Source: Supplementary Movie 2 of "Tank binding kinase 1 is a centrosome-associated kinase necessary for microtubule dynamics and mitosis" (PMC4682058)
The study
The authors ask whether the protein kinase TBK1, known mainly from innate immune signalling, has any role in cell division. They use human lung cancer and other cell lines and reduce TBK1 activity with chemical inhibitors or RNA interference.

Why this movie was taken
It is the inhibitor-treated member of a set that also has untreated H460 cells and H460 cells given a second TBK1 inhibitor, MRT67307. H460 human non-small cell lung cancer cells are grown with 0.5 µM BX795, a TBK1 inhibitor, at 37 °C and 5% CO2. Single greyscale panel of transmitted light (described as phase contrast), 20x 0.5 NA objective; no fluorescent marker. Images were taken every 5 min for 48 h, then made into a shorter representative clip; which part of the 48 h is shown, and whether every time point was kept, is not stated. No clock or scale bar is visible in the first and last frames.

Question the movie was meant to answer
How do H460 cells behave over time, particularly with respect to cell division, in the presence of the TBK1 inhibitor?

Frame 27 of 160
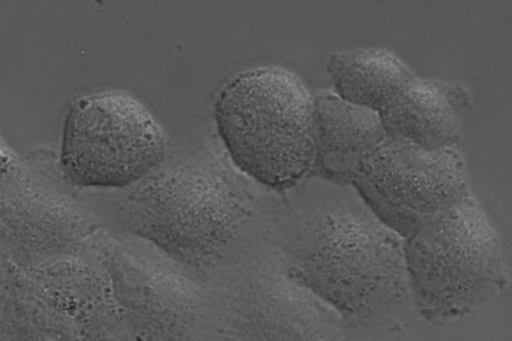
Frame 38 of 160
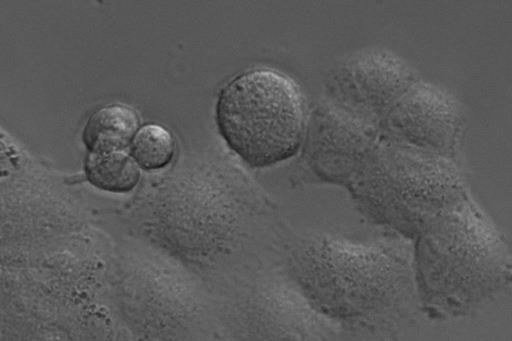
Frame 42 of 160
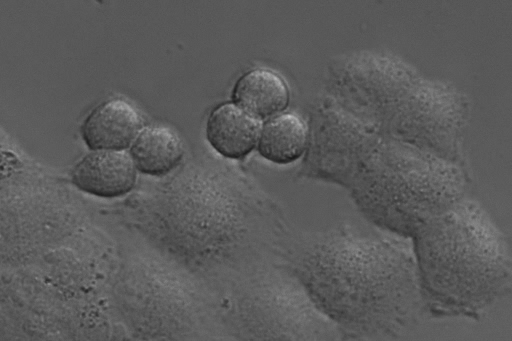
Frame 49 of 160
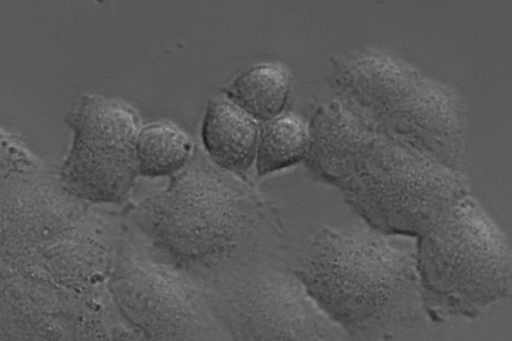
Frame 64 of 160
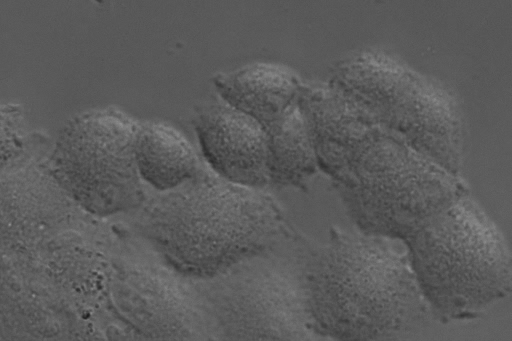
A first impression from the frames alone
All recognised multipolar divisions are in cells at the outer colony edge; the countable interior divisions look bipolar. Seen: the first, second, fourth and flank cells all face open substrate and cleave into three or four. The third cell, the fifth cell and the granular interior cell near frame 149 appear to cleave into two, although the last two are partly hidden or cropped. Inference: under the same drug, position could matter. Edge cells are thicker and more asymmetrically attached, which could alter rounding, pole clustering or spindle-pole integrity. Alternatively, edge cells may be larger and already polyploid, or this may be chance or clip selection. The numbers are very small.

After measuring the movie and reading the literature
Multi-way divisions at colony edge: not established
In one clip of drug-treated lung cancer cells, all four cells that split into three or four touched bare substrate, but so did two of the three cells that split in two, so these seven divisions cannot show that position matters.

The needed test, a count by real contact with open substrate, came out against the claim. The first reader noticed that, in one clip of H460 lung cancer cells under BX795, every cell seen to split into more than two lay at the colony edge while those inside split in two. In fact 4 of 4 multipolar cells but also 2 of 3 countable bipolar cells touch bare substrate.

The multipolar cleavages are real. Two top cells form three lobes at frames 37-44, a right-hand cell four at 113-114, and the flank cell four at 143-144. They persist over several frames and are not duplicates or a splice. Some lobes later appear to merge: the flank cell's four become two by frame 148.

The position rule fails. The fifth cell, labelled interior, lies between an inner gap and outer open substrate in frames 120-134 and cleaves into two, though it is cropped below. The third faces bare gaps on both sides and cleaves into two. The fourth, a multipolar 'edge' cell, has most of its open border on an inner gap. Only the granular cell at frame 149 is clearly enclosed. The first labels give 4/4 against 0/3 (p=0.029, post hoc); moving the fifth cell gives 0.14, and counting any bare contact 0.43. An automated free-border measure failed on the enclosed cell and was discarded.

Size is a confounder: multipolar outlines are 7895-10582 square pixels against 8488, at least 6184 and about 6532 for bipolar ones, with overlap.

About seven resolved untreated divisions, edge included, were all two-way. With MRT67307, one nearly isolated cell makes about four lobes and regresses to one; there is no interior comparator.

The paper offers a plausible cause, untested in these cells: extra spindle poles in BX795-treated H460 (Fig 4) and 4n+ cells rising from 1.05 to 17.1% (Fig 3). The passages read do not discuss colony position. Adhesion through retraction fibres aids centrosome clustering (PMC12121739), so an adhesion effect is conceivable, but E-cadherin contacts reduce clustering (PMC5748979), which would predict the opposite. Search found no direct edge-versus-interior test.

Judgement: the edge association is most likely small numbers, labelling and clip framing. No enclosed multipolar cell was seen, so a modest effect is not excluded; a full-field count with DNA and centrosome markers would settle it.

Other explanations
1) Larger or already polyploid cells are the multipolar ones, and size covaries with edge spreading (about 0.4 as a contributor; overlaps the main account). For: the three largest outlines are multipolar. Against: cell 3 (8488 px2, bipolar) exceeds cell 4 (7895 px2, multipolar); one outline is cropped and one uncertain; no DNA marker, so ploidy untested.
2) True adhesion-geometry or contact effect on pole clustering or integrity (about 0.07). For: literature links adhesion to clustering (PMC12121739); 0 enclosed multipolar cells seen. Against: cells 3 and 5; control edge cells are bipolar. E-cadherin contacts lower clustering in PMC5748979, which if it applied here would predict MORE multipolarity inside colonies.
3) Detection bias (about 0.3 as a contributor): edge cells round up with sharp relief, while lobes of flat or cropped interior cells could be missed. Against: the frame-149 interior division is readable as two.
4) Imaging artefact or frame splice (below 0.03): no duplicates, little drift, and lobes persist over several frames.

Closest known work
Nearest opened for the multipolar part: PMC4682058 (source; searched passages, figures 2-4, supplement legends): same drug and cell line, extra poles and 4n+ cells; no position analysis found.
Nearest opened for the position idea: PMC12121739 (by keyword): Myo10/HSET, retraction-fibre adhesion and centrosome clustering; it cites Kwon et al that micropatterned ECM alters clustering. Same idea that adhesion shapes pole number; different cells and no colony-edge scoring in the passages read.
PMC5748979 (opened by keyword): E-cadherin reduces cortical contractility and so clustering, giving multipolar divisions; neighbour contact matters, but in the opposite predicted direction.
Abstracts only: PMC6422193 (Aurora A inhibition limits clustering); PMC4891019 and PMC6721694 (cytokinesis regression or polyploidy with multipolar division); PMC3208627 (p53-dependent clustering in tetraploid cells).
A search for colony edge versus interior multipolar mitosis returned no direct test. What is left as new: nothing supported; only an untested edge hypothesis.

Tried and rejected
Tests the claim needs that could not be run: a full-field edge/interior count under drug and control (clips are crops), matching for size or ploidy, DNA and centrosome markers, fixed adhesion geometry.
Automated free-perimeter fraction from local texture: values cell 1 0.56, cell 2 0.48, cell 3 0.86, cell 4 0.46, cell 5 0.50, flank 0.52, interior 0.49. Taken at face value it shows no edge difference, but it scored the enclosed interior cell as 0.49 free (flat neighbours read as substrate; the reference patch contained cells after frame 10). It failed its own check and is not used for or against; contact was judged by eye on magnified images. Hand-drawn areas from the same call are kept as rough values. A search for BX795 off-targets on Aurora kinases gave no direct test. Mitotic duration was not measured because flat cells give no clear rounding onset. Whether lobe mergers are true fusions is unresolved without a membrane marker.

